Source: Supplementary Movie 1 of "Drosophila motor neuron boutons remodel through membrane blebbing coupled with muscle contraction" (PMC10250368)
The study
The authors film the neuromuscular junction of semi-dissected third-instar Drosophila larvae, where motor neurons end on body-wall muscle in round swellings called boutons. They examine how the nerve terminal changes shape after strong stimulation and at rest, and test the roles of the cytoskeleton and the muscle.

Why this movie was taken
It is part of the basic description of wild-type terminals after stimulation with high-potassium saline, given before imaging. Neuronal membrane is labelled with CD4-Tomato (NSyb-Gal4, all neurons), shown in grey; muscle is not labelled. The larva is not anaesthetised, so the preparation can move and shift in the field or in focus. Single panel, spinning disk confocal; the methods say videos were analysed as maximum projections of z-stacks. The printed clock runs from 00:00 to 20:08, read as min:s (unit not printed), about 8 s per frame over 152 frames. Scale bar 2 µm. The legend mentions an arrow marking a site of interest.

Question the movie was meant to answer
Does the shape of the neuronal membrane change after stimulation, and if so where, how and how quickly?

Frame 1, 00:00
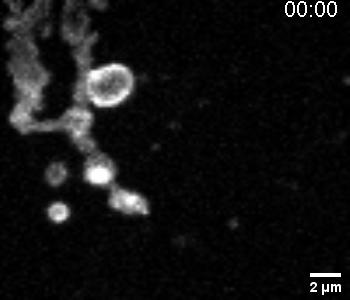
The motor neuron ends here on body-wall muscle as branches of boutons, the swellings where vesicles fuse and release glutamate onto the muscle, which fills the unlabelled space around them. CD4-Tomato marks neuronal membrane, so it reports the terminal's outline and internal membranes but not synapses or muscle. In other work, strong activity at this junction adds new boutons within minutes, often smooth "ghost" boutons that initially lack postsynaptic machinery. High-potassium saline depolarises the whole terminal, driving calcium entry and massive release; this movie asks whether the membrane then changes shape, where and how fast.

Stimulation is already over, so this is not an unstimulated baseline. Two branches joined by a thin bridge carry irregular, closely packed boutons, and one branch runs on to a tapered end bouton. Beside it sits a round bouton about 3 µm across, with a sharp membrane rim and a dimmer interior. Its smooth, inflated form suggests a recently added bouton, though one frame cannot show when it formed. Two smaller round profiles lie apart from the branch, either detached or joined by necks too thin or dim to resolve. The intense patch in the penultimate bouton is probably concentrated membrane, or a second bouton overlapping in projection.

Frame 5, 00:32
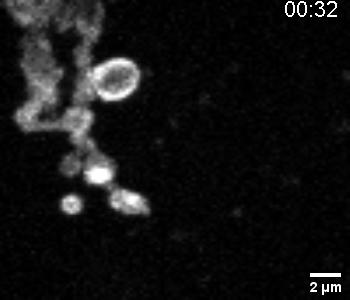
The terminal adds no bouton over these 32 s; its parts mainly shift relative to one another. The two small round profiles move together, about 1 µm toward the main branch, while keeping roughly their size and spacing. The neighbouring branch shifts the same way, narrowing the gap across the bridge, whereas the bright penultimate bouton and tapered end bouton hardly move. This shared, gradual displacement fits muscle shifting or tilting in the unanaesthetised larva, with parts of the terminal at different depths, better than active migration of two separate boutons.

The dimmer profile now has a faint strand reaching the branch just above the penultimate bouton. This may be a thin neck coming into view, which would favour an attached bouton, but overlap in projection is also possible. The large bouton moves about half a micrometre outward without clearly growing and still abuts its branch, so its inflated shape is stable on this timescale.

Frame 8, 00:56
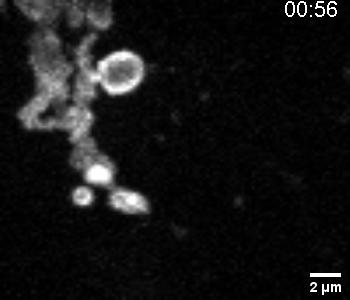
The large round bouton now shows how it joins the nerve terminal: a short, bright neck, about half a micrometre long, ties it to the side of its parent branch. The bouton has moved about half a micrometre away from this stretch of branch while staying roughly 3 µm across, and its broad contact has narrowed stepwise into a stalk. It is therefore probably a side bouton continuous with the branch, not a vesicle lying on it. The neck may have been stretched, or the tilting tissue may simply have exposed it; the movie does not show it forming.

The isolated small profile drifts nearly 1 µm further toward the branch, and the dimmer one now overlaps it. The neighbouring branch again shifts the same way while the bright penultimate and end boutons stay put, which supports passive tissue movement at different depths. The dim profile's overlap is not evidence of fusion, and its attachment remains unresolved. No new bouton appears.

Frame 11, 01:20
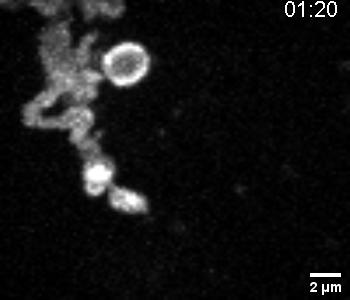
The neck of the large bouton is probably being drawn out and thinned. Over 24 s the bouton shifts about 0.6 µm further from the stretch of parent branch it joins, which hardly moves. The stalk is still continuous at 01:04, then becomes a tapered stub on the branch that points at the bouton across a faint gap. The membrane bridge has either thinned below resolution or tilted out of alignment; separation is not shown. The bouton stays round and about 3 µm wide, so this strain does not visibly collapse or deflate it.

The neighbouring branch, the upper boutons and the isolated small profile all drift roughly the same way, so tissue layers probably shear past one another, pulling on the neck. The parent branch itself stays behind: its upper end is now a tapered tip, with a widening dark gap to the upper boutons it had seemed to run into. That contact was either overlap or a link now too thin or deep to see. The small profile now overlaps the penultimate bouton without evidence of fusion. A thin nub appears on the far side of the branch as the dim profile moves across, so its earlier strand may cross the branch rather than attach there.

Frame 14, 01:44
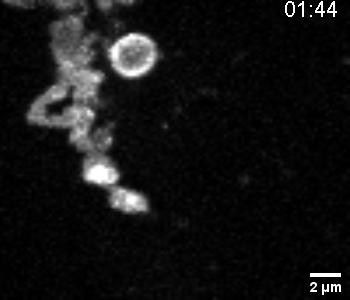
The two small profiles are not being absorbed by the branch: both have now crossed it, which implies they lie at a different depth. The dimmer one emerges on the far side as a rounded body just over 1 µm wide with a thin strand leading ahead of it, so the strand seen earlier did not anchor it to this branch. The brighter one slides across the penultimate bouton and bulges from its opposite side. Both are probably carried by a shifting tissue layer, and may be joined to the arbor by processes too faint to resolve.

The large bouton keeps its size and rim but moves about 0.7 µm in the same general direction as the upper boutons. Its gap from the stub on the branch widens to roughly 0.8 µm, with no visible bridge. My earlier reading of that stub as a stretched neck is now weaker, because overlap could have produced it; faint membrane nearer the upper boutons may mark another link. No new bouton forms.

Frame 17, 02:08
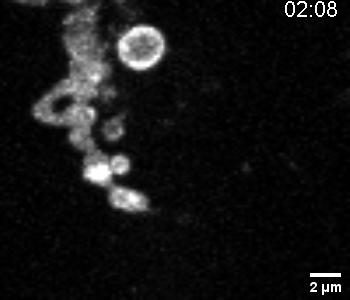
The two small profiles come through the crossing as intact, rounded membrane bodies, which rules out their fusing with the branch. Each is just over 1 µm wide with a rim and dimmer interior, like a miniature of the large bouton, so they are probably small boutons or membrane-bound fragments. The brighter one still abuts the penultimate bouton, while the dimmer one is now clear of the branch and keeps its leading strand. The penultimate bouton keeps its intense patch, so that membrane belongs to it and not to the passing body.

Both bodies, the large bouton and the upper boutons move roughly 0.7–1 µm in a shared direction, while the end bouton stays put. The large bouton therefore keeps its distance from the upper boutons, so it probably lies in the same moving layer; no neck is resolved. The opening between the joined branches narrows, consistent with continued shear.

A dim bulge under 1 µm also appears beside the branch. It could be a new protrusion, but another hidden profile being uncovered by the same drift is more likely.

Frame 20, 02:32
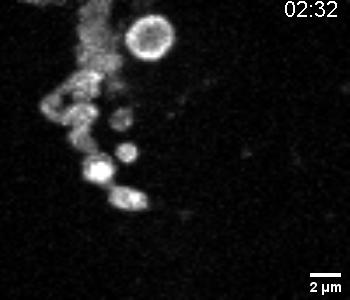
The terminal is still being sheared, and the small membrane bodies now look like one moving group. The brighter one pulls clear of the penultimate bouton by 02:24, with no membrane bridge left between them, so they were only neighbours in projection. The penultimate bouton, no longer abutted, shows its own rim around the intense patch.

The two small bodies and the large bouton all travel about 0.9 µm the same way, and the dim bulge travels slightly less. The bulge therefore did not sprout from the adjacent branch; it is probably a third profile being uncovered. These three profiles keep a roughly regular 2 µm spacing in a row, and the dimmer body's strand, now fading, pointed along it. They may be small boutons strung on a very fine process, though none is resolved.

The upper boutons move similarly, the bridge's outer bend about 0.6 µm, and the end bouton hardly at all. The linked branches thus flex, narrowing their opening, without breaking. The large bouton stays round and about 3 µm wide.

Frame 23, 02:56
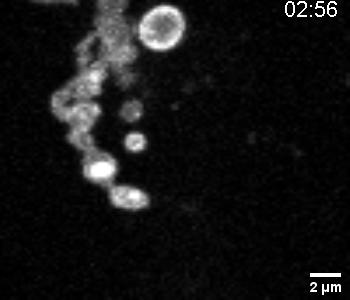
The moving layer slides far enough to uncover a part of the terminal it had hidden. As the upper boutons shift about 1 µm, a thin-walled membrane arc emerges on their trailing side. It is only a faint shoulder at 02:40, but by 02:56 it encloses a dark opening and meets the top of the linked branches. The arc brightens exactly where the overlap clears, so it is existing membrane rather than new growth. It lies where the parent branch's tapered upper end was last visible at about 01:36, with a similar bend, so it is probably that same process, which the drifting boutons had covered. The upper boutons therefore pass above or below the parent branch and are not in line with it.

The large bouton and both small bodies move about 0.8–1 µm the same way, while the penultimate and end boutons stay nearly fixed and the opening at the bridge narrows further. The large bouton remains round and about 3 µm wide. The upper boutons now come almost edge to edge with it, but no neck is resolved.

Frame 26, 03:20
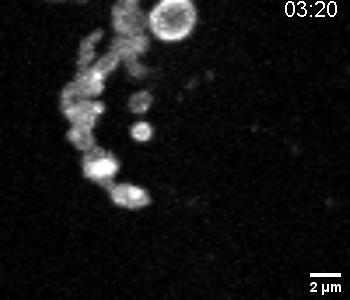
The moving tissue layer now exposes the link that probably joins the two parts of the terminal. As the upper boutons shift another 0.8 µm or so while the top of the linked branches stays put, a diagonal process spans the widening space. It starts short at 03:04, and by 03:20 it is a straight tube over 1 µm long with membrane along both sides. It lengthens without visibly thinning, so uncovering or straightening of a slack connection explains it better than outgrowth or severe stretching. A continuous link would also explain how the drifting layer bends the lower branches, closing their opening to a slit.

The arc opens at its upper end and becomes a finger about 2 µm long, so its closed loop was made by overlap with the upper boutons and the tube. Its tapered, bent tip again matches the parent branch's upper end, which strengthens that identity and argues against a new protrusion. The dim bulge now looks continuous with the upper boutons, so it is more likely their side protrusion than a third separate profile. The large bouton and small bodies drift on with little change in size.

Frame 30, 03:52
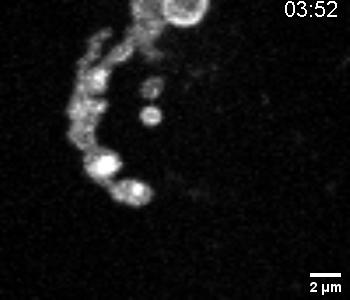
The drifting layer now visibly pulls the lower terminal straighter, which strengthens the case that the diagonal tube is a real, load-bearing connection. The large bouton and both small bodies travel about 1.2 µm in 32 s and the upper boutons keep pace, while the penultimate and end boutons move only 0.2–0.3 µm. Between them, the exposed tube grows to about 2 µm, and the linked branches lose most of their outward bow as their opening all but closes. The tube stays broad along most of its length but tapers toward the linked branches, so mild stretching may now add to uncovering; it does not break.

The small bodies stay just under 2 µm apart and the brighter one shows a clear rim. A barely visible thread spans their gap at 03:52, a hint of a fine process linking them, but it is too faint to confirm. The large bouton is leaving the field, so its size can no longer be followed. No new bouton forms.

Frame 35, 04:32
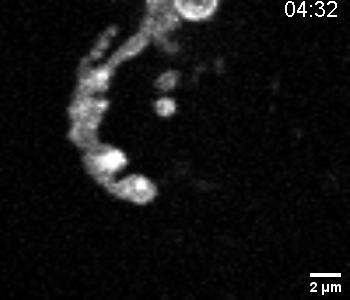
The drifting tissue layer keeps pulling on the terminal, but more slowly, and the connecting tube bears the difference without breaking. The small bodies move about 1.1 µm in 40 s and the upper boutons similarly, while the top of the linked branches follows by only about 0.3 µm. The tube between them lengthens by roughly half a micrometre and becomes smoother, with a narrower taper at the branch end, so mild stretching now probably adds to uncovering.

The thread between the small bodies is still visible at 04:00, when the dimmer one tapers toward it, then fades. Their spacing stays just under 2 µm, so a fine link leaving focus fits better than a snapped one.

In the penultimate bouton, the intense patch shifts about half a micrometre away from an almost fixed opposite edge, making the profile longer. This reopens my conclusion that the patch belongs to this bouton: it may be an overlapping bouton at another depth, a tilting bouton or a real bulge. No separate new bouton appears.

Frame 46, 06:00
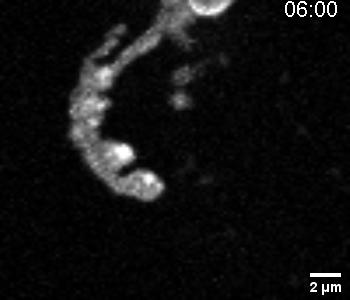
The drift slows sharply. The brighter small body covers about 1 µm in 88 s, where it previously covered that in 40 s, so the muscle or surrounding tissue is probably settling. The connecting tube still takes up the difference: the upper boutons move about 1 µm while the top of the linked branches hardly follows, and the tube lengthens by over half a micrometre without breaking.

The lower terminal, previously almost still, now changes too. The intense patch shifts about 0.7 µm away from the nearly fixed outer edge of its branch, and the end bouton's tip moves about 0.5 µm the same way. The patch now looks like a knob on the inner side of a shaft that continues to the end bouton. Real bulging is possible, but this shared movement favours tilting of a pre-existing bouton.

The small bodies keep their spacing, while the brighter one dims progressively, probably by leaving focus. No separate new bouton forms.

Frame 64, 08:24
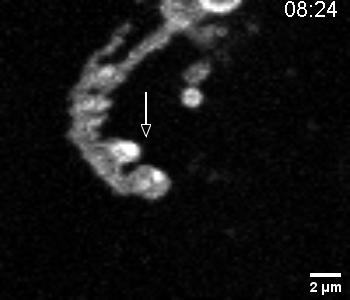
The terminal is now nearly settled, and the part worth following is the bright knob on the inner side of the lower branch. The authors' arrow, present from 07:20, marks the space just beyond its tip, where no labelled membrane lies yet. The knob reaches about 0.4 µm further inward over 144 s, and its base is becoming better defined, giving it a short finger shape. The end bouton's tip shifts by a similar amount, so residual tilt still explains much of this; local bulging is possible but not yet separable. No new bouton has formed.

The small bodies keep fading until 07:04, then both return at 07:12, within one 8 s step and sharply outlined, together with fine membrane beside the upper boutons. So abrupt a joint return shows that their dimming was loss of focus, not membrane loss. The brighter one is a smooth sphere just over 1 µm wide, and its elongated neighbour now tapers onto it, which favours beads on one fine process. Drift continues at only about 0.8 µm over the interval, and the connecting tube stays intact.

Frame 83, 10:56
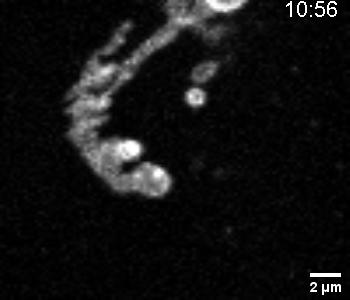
The terminal has almost stopped moving, and the knob has not extended: its tip advances by no more than about 0.1–0.2 µm in 152 s while the end bouton stays put. That weakens the idea of steady outgrowth after the drift. By 10:56 the knob instead reads as a rounded head about 1.3 µm wide, set off from a broader, dimmer base. A small bouton beginning to take shape would look like this, but so would a slight tilt or focus change, and the head appears sharply rounded only in the last frame. The arrow is gone by 10:56, and the space it marked still holds no labelled membrane.

The connecting tube now shows a dark slit along its lower end, so it runs past the first swelling of the branch before joining it, further along than I had placed it. The two small bodies stay round or oval, with dimmer centres, but a narrow gap opens between them, so contact no longer supports a link.

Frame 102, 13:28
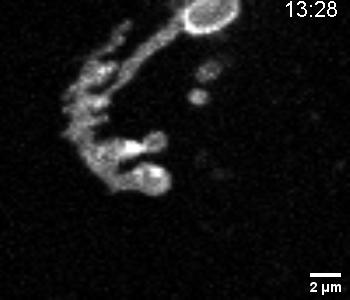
The nerve terminal now makes a new bouton, and it starts abruptly. The knob's tip is smooth and still through 12:08. Eight seconds later it bears a nub about half a micrometre long; the bud reaches about 0.8 µm by 12:24 and 1.2 µm by 12:40. By 13:04 it is a bouton about 1.4 µm across with a membrane rim and dimmer interior, which then changes little. It fills the space the arrow marked. The end bouton and branch move by no more than about 0.1 µm, so tilt does not explain the change.

Fast expansion that slows to a plateau within a minute fits bleb-like, pressure-driven budding better than slow outgrowth, although neither pressure nor cytoskeleton is visible. In other work, new boutons at this junction arise both by filopodial growth and by rapid budding (PMC6709223). As the bud rounds up, the knob tapers into its bright neck, so the knob was probably the budding site and may supply membrane.

Just before the bud appears, the large bouton, whose rim had stayed at the edge of the field, slides about 1.1 µm toward the lower branch between 11:28 and 12:08. The nearby end of the connecting tube follows by about 0.3 µm and the small bodies by 0.1–0.2 µm, so the movement is local. The authors' legend reports visible muscle contraction with this budding event; this shift may be its sign, but muscle is unlabelled and a causal link remains a guess.

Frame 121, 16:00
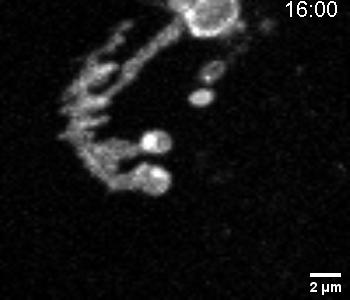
The new bouton takes in the intense membrane patch that had sat behind its neck. The patch creeps only about 0.2 µm toward the bouton until 15:12, narrowing to a wedge at the neck. It is in the neck at 15:20 and mostly inside at 15:28, and by 15:36 it sits about 1.1 µm further on as a compact mass in the neck-side half of the bouton. The neighbouring end bouton barely moves, so tilt cannot explain this. The vacated knob is now a dim, tapering stalk still joined to the branch.

This corrects my reading of the patch as the knob's own membrane: it is probably a mobile mass of internal membrane, perhaps endosomes or bulk membrane retrieved after stimulation. Flow or motor transport could carry it, and the wedge-then-jump suggests passage through a constriction. The bouton was mostly inflated before this cargo entered, but it does widen once the mass is inside, from about 1.4 to 1.6 µm across by 16:00. Added membrane or fluid carried in with the mass could cause this.

The small bodies fade, then sharpen together at 14:40, a focus change that precedes the transfer. The brighter one returns as an oval, not the sphere it was earlier, so it has turned or been deformed while out of focus.

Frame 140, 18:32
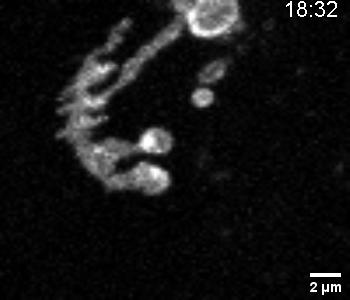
The new bouton persists as a stable compartment: over 152 s it becomes slightly rounder but grows by no more than about 0.1 µm, and its tapering stalk still joins it to the branch. Its fast inflation was therefore neither followed by collapse nor by continued outgrowth. The intense internal membrane stays in the neck-side half, so the earlier jump has not led to free mixing. It is probably tethered or too bulky to disperse, and its edge toward the dimmer half softens only slightly.

The brighter small body changes faster. It stays oval until 17:44, roughly 1.7 by 1.2 µm, then becomes a sphere about 1.4 µm wide by 18:08, with its side facing the branch pulled in. It remains round at 18:32, while its neighbour keeps its oval shape, so a shared focus change is unlikely. Release of local tension, with membrane rounding at similar volume, could explain this, but rotation to an end-on view remains possible. No further bouton forms.

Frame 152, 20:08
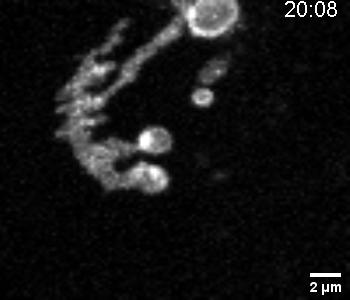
The terminal holds its new shape, so the bouton has become a lasting part of the arbor over the roughly seven minutes since it inflated. It remains about 2 µm long, joined by its tapering stalk, with no measurable growth or retraction over these 96 s. The intense internal membrane stays as a compact mass against the neck, its inner edge only flickering. This supports a tethered or bulky mass over freely diffusing membrane.

The smaller round body also stays compact, about 1.3 µm across, with a rim and dimmer centre coming in and out of view. Its rounding was therefore not a brief fluctuation, though rotation is still not excluded.

Overall, this stimulated terminal made one clear new bouton: fast local inflation around 12–13 min, then a plateau and a later, separate transfer of internal membrane. Other branches were mainly displaced by tissue movement. Without muscle or synaptic labels, the movie cannot show what drove the budding or whether the bouton is functional.

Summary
The motor neuron ends on muscle in a chain of boutons, the swellings that release glutamate. High potassium had already driven release before imaging, and CD4-Tomato reports only neuronal membrane. From 00:00 to about 06:00, most change is displacement. The upper boutons, a 3 µm round bouton and two small bodies drift together while the end bouton barely moves, and a connecting tube is uncovered, perhaps mildly stretched, without breaking. Probably the muscle or overlying tissue shifts. As drift slows, a bright knob becomes distinct on the inner side of the lower branch (06:00–10:56). Its tip is smooth at 12:08, bears a nub at 12:16 and becomes a bouton about 1.4 µm wide by 13:04. An intense internal membrane mass then moves about 1.1 µm into it (15:12–15:36), leaving a tapering stalk. The bouton widens modestly after this, to about 1.7 µm by 17:10, then holds its shape through 20:08 without collapsing. Fast inflation followed by a plateau fits pressure-driven, bleb-like budding, but pressure was not observed.

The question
Partly. The membrane does change shape: one new bouton forms on the inner side of the lower branch, next to the end bouton. It starts within one 8 s step, extends about 1.2 µm in the first half minute and levels off within a minute, then persists for about seven minutes; 10:56 and 20:08 show the before and after. The nearly stationary end bouton argues against tilt. The movie clearly shows where and how fast, but the mechanism is only inferred. It also cannot show that stimulation caused the budding, because there is no unstimulated control here and only one event; another movie of the study shows buds forming at rest. The large round bouton was present from the start, so its formation was not seen.

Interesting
First, the bouton inflates before the intense membrane mass enters, about 2.5 minutes later, and the mass then stays near the neck. The initial expansion may therefore not need this membrane to enter, whereas the later, smaller widening begins as it arrives and may depend on it. The mass could be endosomal or retrieved after stimulation. I am confident of the order, not of the identity. Endosome and synaptic-vesicle markers, with photobleaching of the mass, would test it.

Second, the large round bouton slides about 1.1 µm between 11:28 and 12:08, just before the bud appears, while the connecting tube and lower branch hardly move. The authors' legend reports visible muscle contraction with this event, and this local shift may be its sign. Contraction might trigger budding, but a single coincidence is weak evidence. Imaging labelled muscle at the same time, or evoking contraction optogenetically, would test it.

Third, the connecting tube stays continuous while the parts it joins move micrometres apart. It may hold slack or be reinforced by cytoskeleton. Continuity is fairly certain, but true stretch is not, because uncovering and tilt contribute. Three-dimensional length measurements with a microtubule label, then microtubule disruption, would separate these.

